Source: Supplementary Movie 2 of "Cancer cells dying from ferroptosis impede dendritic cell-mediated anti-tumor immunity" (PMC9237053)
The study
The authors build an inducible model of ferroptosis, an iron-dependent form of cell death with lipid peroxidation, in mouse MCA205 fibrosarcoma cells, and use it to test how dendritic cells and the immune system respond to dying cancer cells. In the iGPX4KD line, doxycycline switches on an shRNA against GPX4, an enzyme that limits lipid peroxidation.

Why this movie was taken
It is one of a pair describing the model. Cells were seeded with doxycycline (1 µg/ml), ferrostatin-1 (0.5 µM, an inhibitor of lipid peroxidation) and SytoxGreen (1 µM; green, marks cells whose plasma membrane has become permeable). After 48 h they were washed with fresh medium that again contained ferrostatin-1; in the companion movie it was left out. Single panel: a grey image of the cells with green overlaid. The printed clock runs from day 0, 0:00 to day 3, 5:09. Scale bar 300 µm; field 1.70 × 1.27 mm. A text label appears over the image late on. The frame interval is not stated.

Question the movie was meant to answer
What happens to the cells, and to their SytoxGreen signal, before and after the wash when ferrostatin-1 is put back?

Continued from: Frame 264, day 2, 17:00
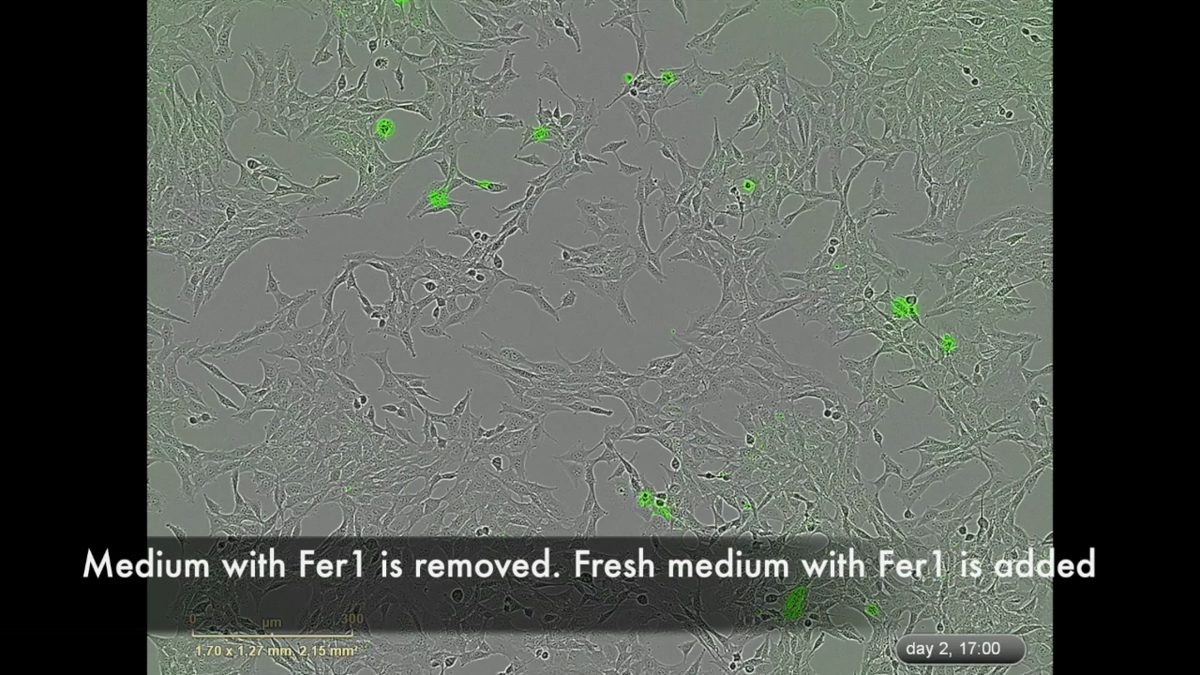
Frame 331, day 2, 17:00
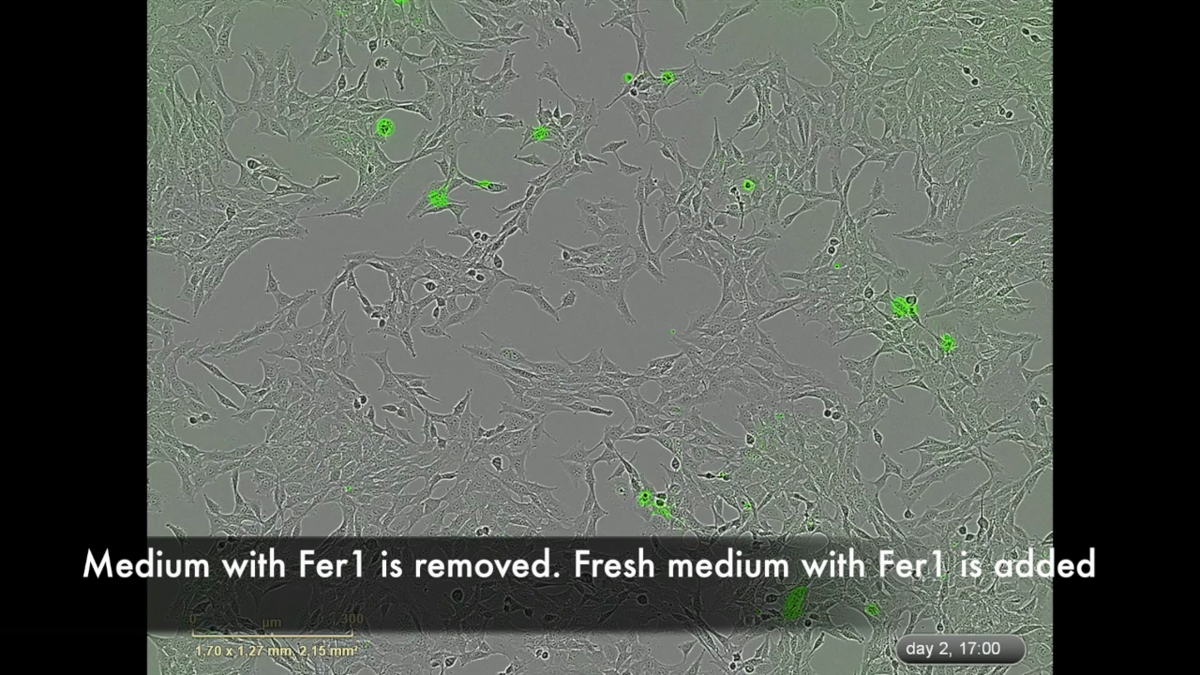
The fibrosarcoma cells have not been given any time to respond here: the clock stays at day 2, 17:00, and every spread cell, round pair and SytoxGreen-positive body holds its place. In a culture that visibly crawls and divides within an hour, this means the movie is being held on one image, not that the cells have stopped moving. The stillness therefore says nothing about ferrostatin-1.

The hold gives the viewer time to read that medium has been exchanged, but it does not show when. Up to this image, the sheets have neither retracted nor lost cells, as a wash might cause, so the exchange has probably not yet happened. With sheets intact and few positive bodies, this image serves as a reference for judging renewed ferrostatin-1.

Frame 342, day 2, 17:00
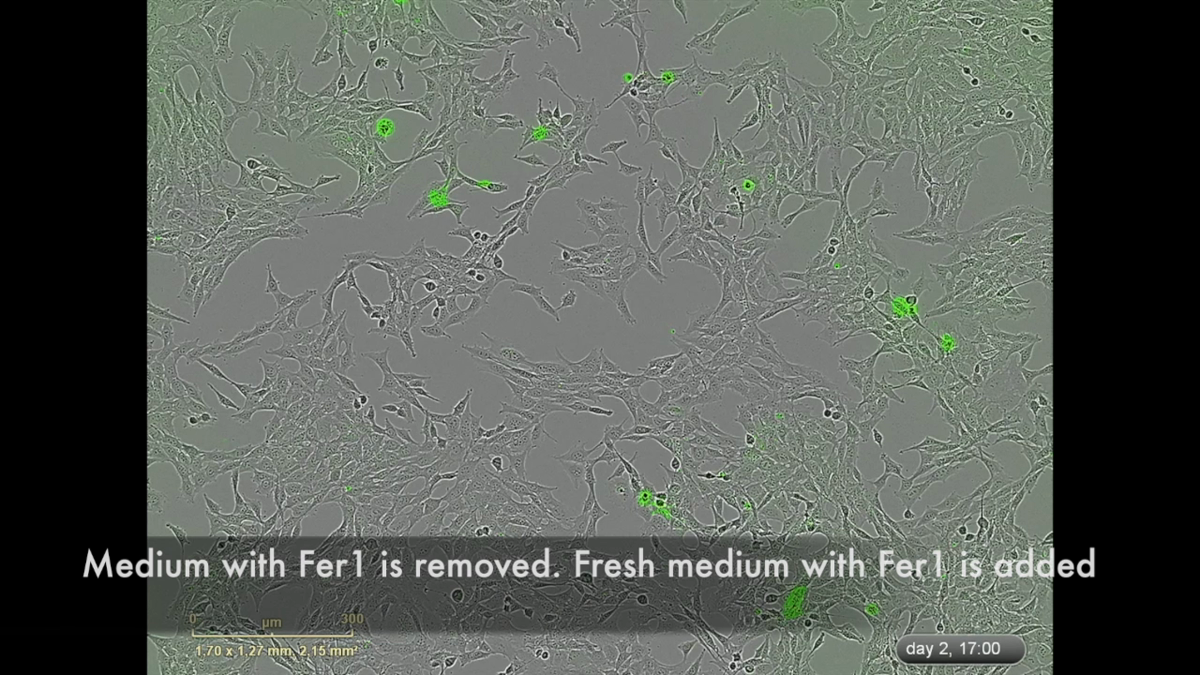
The fibrosarcoma cells have still had no time to respond. The clock remains at day 2, 17:00, and every spread cell, round pair and SytoxGreen-positive body is where it was. The movie is still held on the likely pre-wash image while its label begins to fade, so the stillness is not evidence of protection.

The hours up to day 3, 5:09 will be the test. If GPX4 is depleted and the fresh ferrostatin-1 works, cells should keep dividing and stay negative; if protection lapses, ferroptotic cells would be expected to round or balloon and then become SytoxGreen-positive, as lipid peroxidation opens the membrane. One caution is that the description does not say whether SytoxGreen was also renewed. If it was not, new deaths could be dim, so cell shape and attachment will matter as much as the dye.

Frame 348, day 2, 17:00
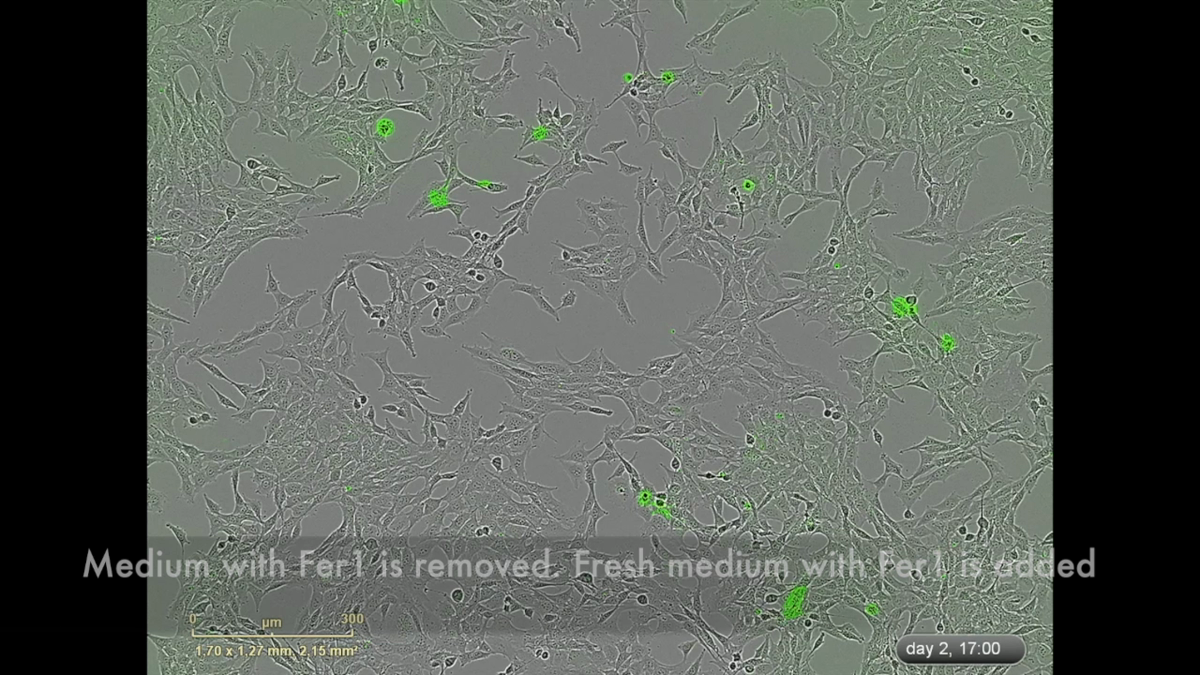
The fibrosarcoma cells have still had no time to respond: the clock stays at day 2, 17:00, no cell or SytoxGreen-positive body moves, and only the label fades. This adds nothing about ferrostatin-1's effect.

The held image does give a clear baseline. About a dozen bright SytoxGreen-positive bodies or clusters stand against many hundreds of spread cells, and the cells beneath the fading label are also attached and negative. The faint signal over the denser sheets, strongest toward the corners, does not pick out individual nuclei. It is more likely background than early membrane failure, so only new, discrete bright bodies should count as deaths. Open gaps also remain between the sheets, leaving the cells room to spread and divide if protection holds.

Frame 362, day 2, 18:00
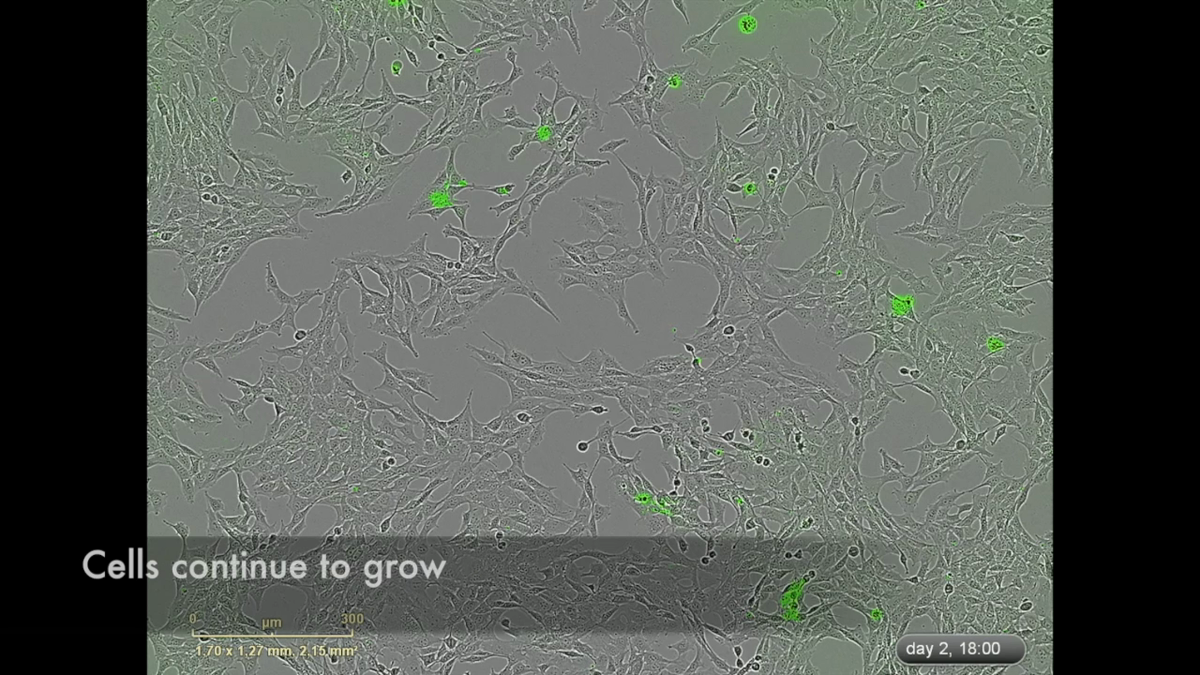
The fibrosarcoma sheets go through another hour attached, spread and almost entirely SytoxGreen-negative, still filling their gaps and showing no sign of a medium exchange. Cells keep turning over: the rounded cells in the centre-left network have gone and spread cells occupy that area, while new round, negative cells and pairs appear in the lower-right sheet, as mitosis and daughter re-spreading would produce. The lower-centre positive mass no longer encloses dark round bodies and has become irregular, again suggesting living carriers of debris.

The round positive body in the upper left is gone, and a similar one appears near the top, about 700 µm away. If they are the same body, it is loose dead material drifting, as the large mass did overnight. A small new signal on one of two adjacent round cells near the centre could be a death or bound debris.

The label now says the cells continue to grow, but if the wash has not yet occurred, this hour shows only growth under the original ferrostatin-1.

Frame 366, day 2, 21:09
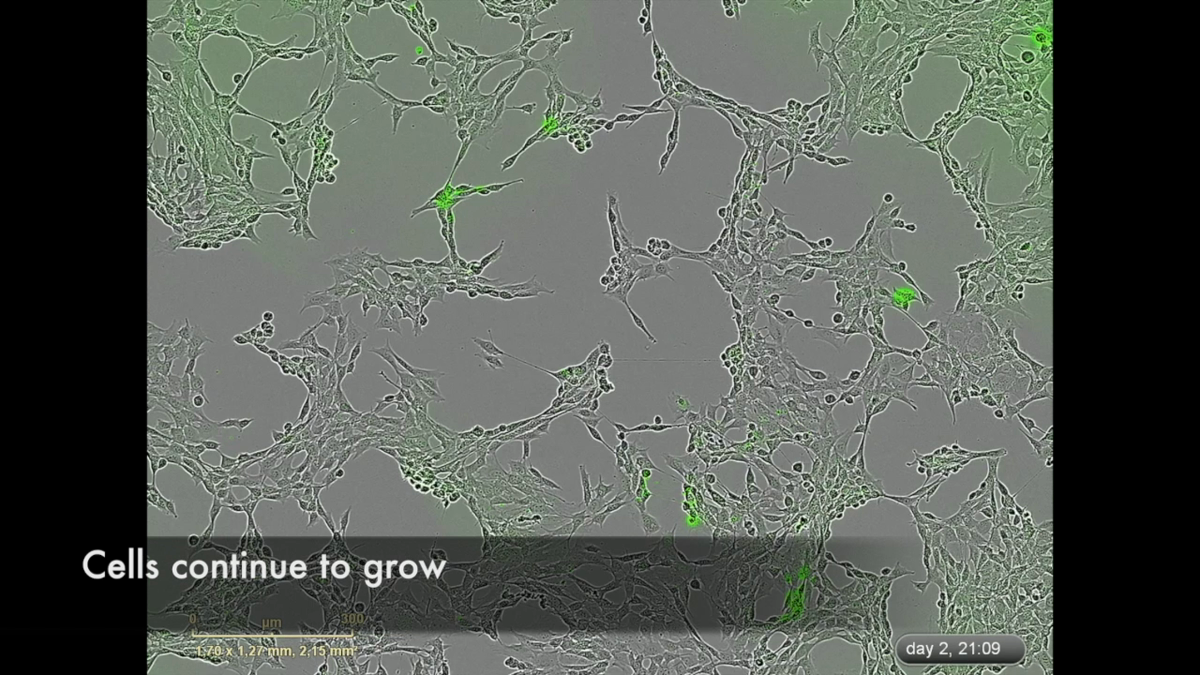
The fibrosarcoma sheets have pulled back into thick cords and clumps, with rounded cells crowded along their free edges; cell cover falls from about 80% to 63% of the field. A strand that crossed the centre has parted, and a fine thread still spans the gap, like a retraction fibre left as cells recoil. The wash probably caused this: flow peels or tears the edges, and actomyosin tension then draws them in. Cooling or low calcium could contribute, and some cells may have been lost.

The clock's jump from hourly times to 21:09 fits the plate leaving the imager for the wash after 18:00, which makes 18:00 the last pre-wash image. In the companion culture, washed into medium without ferrostatin-1, the sheets are likewise intact at 18:00 and retracted in the next image, so the retraction does not depend on losing the inhibitor.

Most cells still exclude SytoxGreen. Several isolated positive bodies have gone, probably rinsed away, and a blurred mass has appeared near the upper right corner, whereas masses on spread cells remain, supporting firmly bound or engulfed debris. Early ferroptotic rounding cannot be excluded. Re-spreading would indicate recovery; this image does not yet show continued growth.

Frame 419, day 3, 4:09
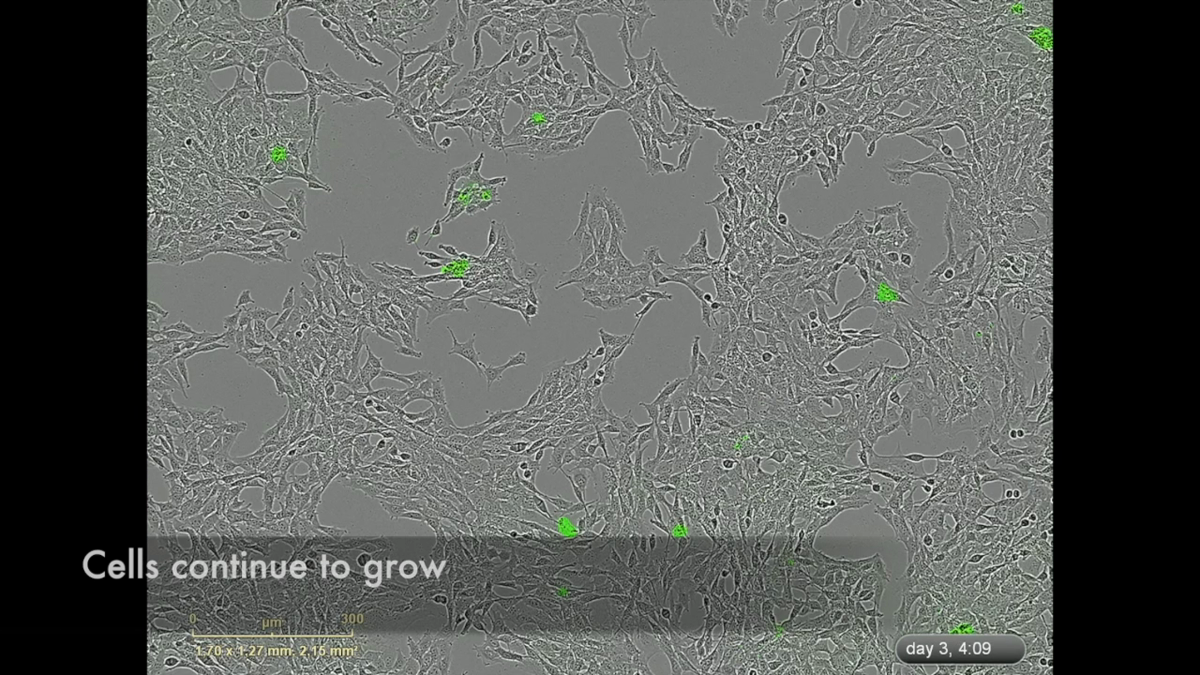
The fibrosarcoma cells have recovered, re-spreading from the retracted cords into broad sheets that cover about 80% of the field again, as much as before the retraction. Most rounded edge cells flatten within the first two hours, too fast for division to explain, so actin protrusion and renewed integrin adhesion probably did most of it. This weakens the early-ferroptosis reading I left open at 21:09 and favours reversible wash stress. The faint signal over the clumps also fades, as expected of background rather than of permeable membranes.

The sheets then keep filling in, and round, negative pairs near the right edge fit continuing mitosis. A large blurred positive mass at the upper left edge at 22:09 is gone an hour later, so it was probably afloat. One positive body present from 23:09 persists in the upper-left sheet, and another appears at lower centre in the last hour; each could be a death or settled debris. Established masses persist among spread cells, and one splits into separate patches.

The companion culture, washed into medium without ferrostatin-1, separates from this one in the same hours: its cords never re-spread, and from 1:09 to 4:09 SytoxGreen spreads through nearly all of its cells. Recovery here, at least seven hours after the probable wash, therefore fits renewed ferrostatin-1 protection.

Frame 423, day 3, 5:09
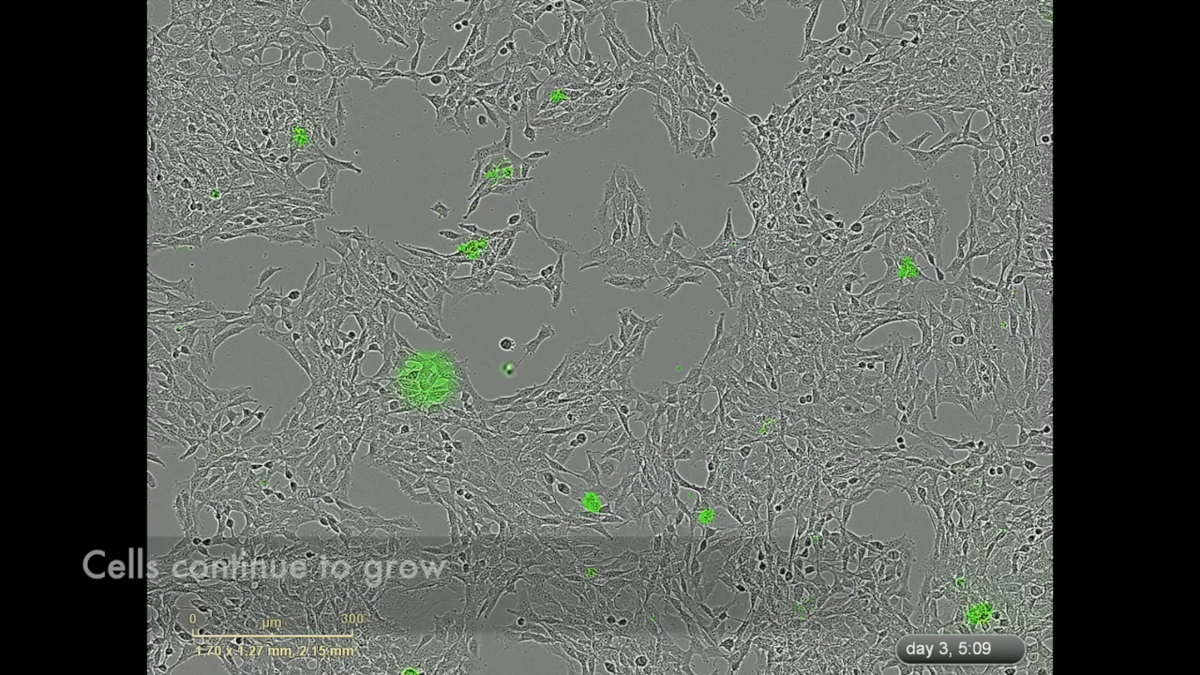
The fibrosarcoma cells end the movie still mostly attached, spread and SytoxGreen-negative, but with a partial setback. More cells are rounded across the sheets, and some free edges have drawn in. In the central gap, where two spread cells lay, one round, negative cell and one spindle now remain, with a small positive body beside them.

The whole culture is displaced by about 55 µm, so the plate was probably moved and the cells may be reacting to that disturbance. In the inhibitor-free companion culture, the dead sheets tear loose and fold in this same hour, which also points to handling of the plate. Mitosis could account for some of the round pairs, and early ferroptotic rounding cannot be excluded without later images.

A blurred SytoxGreen-positive mass about 120 µm across now overlies the left sheet. Intact spread cells show through it, so it is probably dead material afloat rather than a patch of dying cells. A few small positive bodies are also new, but the established masses kept their relative places.

From roughly 90–100 cells to extensive sheets, this supports growth without widespread membrane failure under ferrostatin-1; the companion's near-total death over the same hours shows that protection is lost without it.

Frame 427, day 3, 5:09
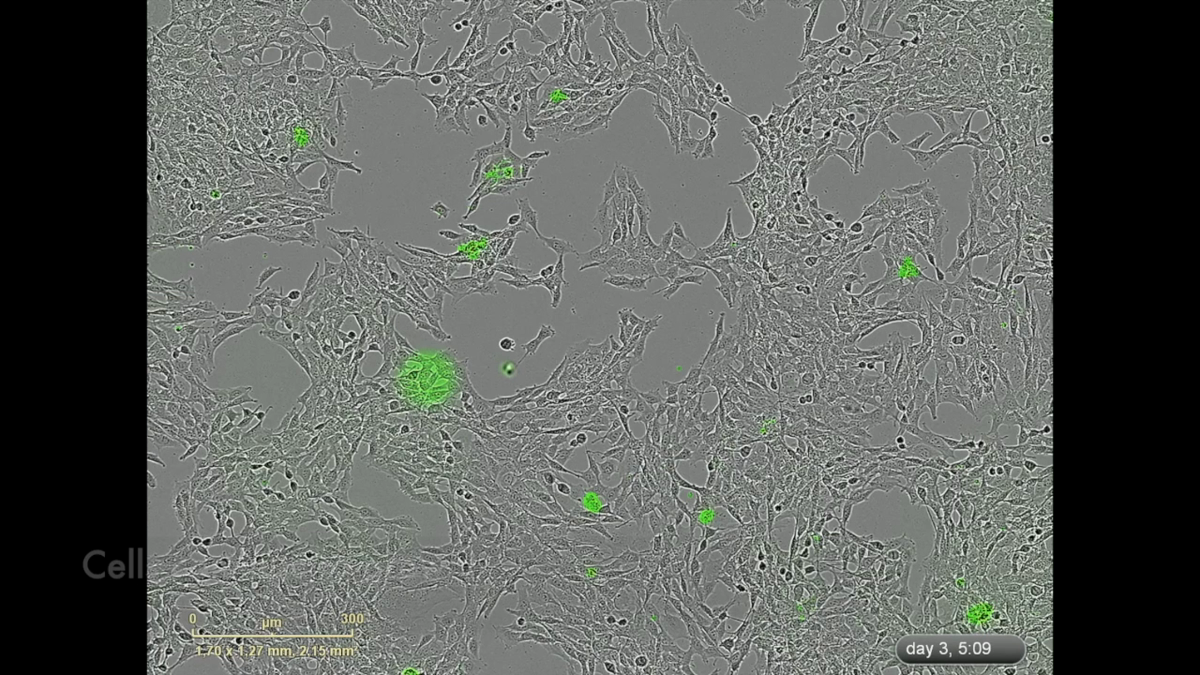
The fibrosarcoma cells have had no further time to act: the clock stays at day 3, 5:09, and every spread cell, rounded cell and SytoxGreen-positive body keeps its place while only the label fades. The stillness is a held final image, so it cannot show whether the rounded cells of the last hour would divide, re-spread or die.

Along the bottom, the cells emerging from beneath the label are attached, spread and mostly negative, with only a few small positive bodies among them, so the label was not hiding a patch of death.

The end state therefore stands: extensive sheets with isolated SytoxGreen-positive masses and no spreading membrane failure, about 8–11 hours after the probable wash. That is what trapping of lipid radicals by ferrostatin-1 should allow if GPX4 is depleted, but this movie shows neither the depletion nor the lipid peroxidation. The late rounding is probably a handling effect, though nothing later confirms it.

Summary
In these fibrosarcoma cells, doxycycline induces an shRNA against GPX4, which normally detoxifies lipid peroxides. Ferrostatin-1 should replace that protection by trapping lipid radicals, keeping membranes closed to SytoxGreen. Roughly 90–100 mostly round cells at day 0, 0:00 attached and began spreading by 1:00–3:00. By 18:00 they were migrating spindles and stars, and tight negative pairs suggested division. They formed strands by day 1, 8:00 and broad sheets by day 2, 11:00, with only isolated SytoxGreen-positive bodies.

At day 2, 18:00 the sheets were intact and covered about 80% of the field. By 21:09 they had retracted into cords covering about 63%, with many rounded edge cells, probably because of the wash. Most re-spread within about two hours, and cover was back to about 80% by day 3, 4:09. At 5:09 the culture had shifted and more cells were round, but most remained attached and negative. GPX4 loss and lipid peroxidation were not imaged.

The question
Before the wash, the cells spread, migrated and multiplied, while SytoxGreen stayed confined to scattered bodies (day 0, 0:00; day 1, 8:00; day 2, 17:00 and 18:00). Afterwards they retracted briefly, recovered and kept broad, mostly negative sheets (day 2, 21:09; day 3, 4:09 and 5:09). The large blurred signal at the end probably comes from floating material.

The inhibitor-free companion movie makes this informative. Its sheets are also intact at 18:00 and retracted in the next image, at 23:09, but they never re-spread. Between day 3, 0:09 and 4:09 its SytoxGreen-positive area rises about ninefold, to nearly all cells, while here it does not rise. The dye therefore still reported deaths after the companion's wash, though more dimly, and follow-up here covers the hours in which unprotected cells died. Putting ferrostatin-1 back thus prevents the wave of membrane failure.

Limits remain. The wash itself is not shown; the clock jump and retraction place it between 18:00 and 21:09, although the label appears earlier. Follow-up is about 8–11 hours. Cover only returned to its earlier level, and cells were not counted, so the labelled "growth" after the wash is less certain than survival. Doxycycline was also left out of the companion's fresh medium; that alone should favour GPX4 recovery, so it is unlikely to explain the deaths.

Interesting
First, several SytoxGreen-positive masses moved with living cells. One drifted freely until a cell reached it at about day 0, 8:00, then stayed with cells and separated into two after its carriers seemed to round up and re-spread. Tumour cells may bind or engulf dead material and pass it to daughters or neighbours. I am fairly confident of carriage, less of engulfment. Confocal imaging with a membrane marker, pH-sensitive labelled debris and actin inhibition would test it.

Second, a large granular cell, which had held only faint SytoxGreen specks, probably became strongly permeable between day 2, 0:00 and 1:00, while neighbours survived. It may have been a polyploid giant cell with a separate vulnerability. Confidence is low, because its identity across frames is inferred. DNA-content tracking, C11-BODIPY, and caspase or ferroptosis inhibitors would help.

Third, the sheets retracted and re-spread within hours, then rounded partly at the end. The first retraction occurs with or without ferrostatin-1, so wash flow, cooling or contractility explains it fairly confidently. The late rounding coincides with a 55 µm shift here and with dead sheets tearing loose in the companion, so handling is likely, but mitosis or early ferroptosis is not excluded. Mock washes, uninduced controls, myosin inhibition and longer imaging with a mitotic reporter would separate these.

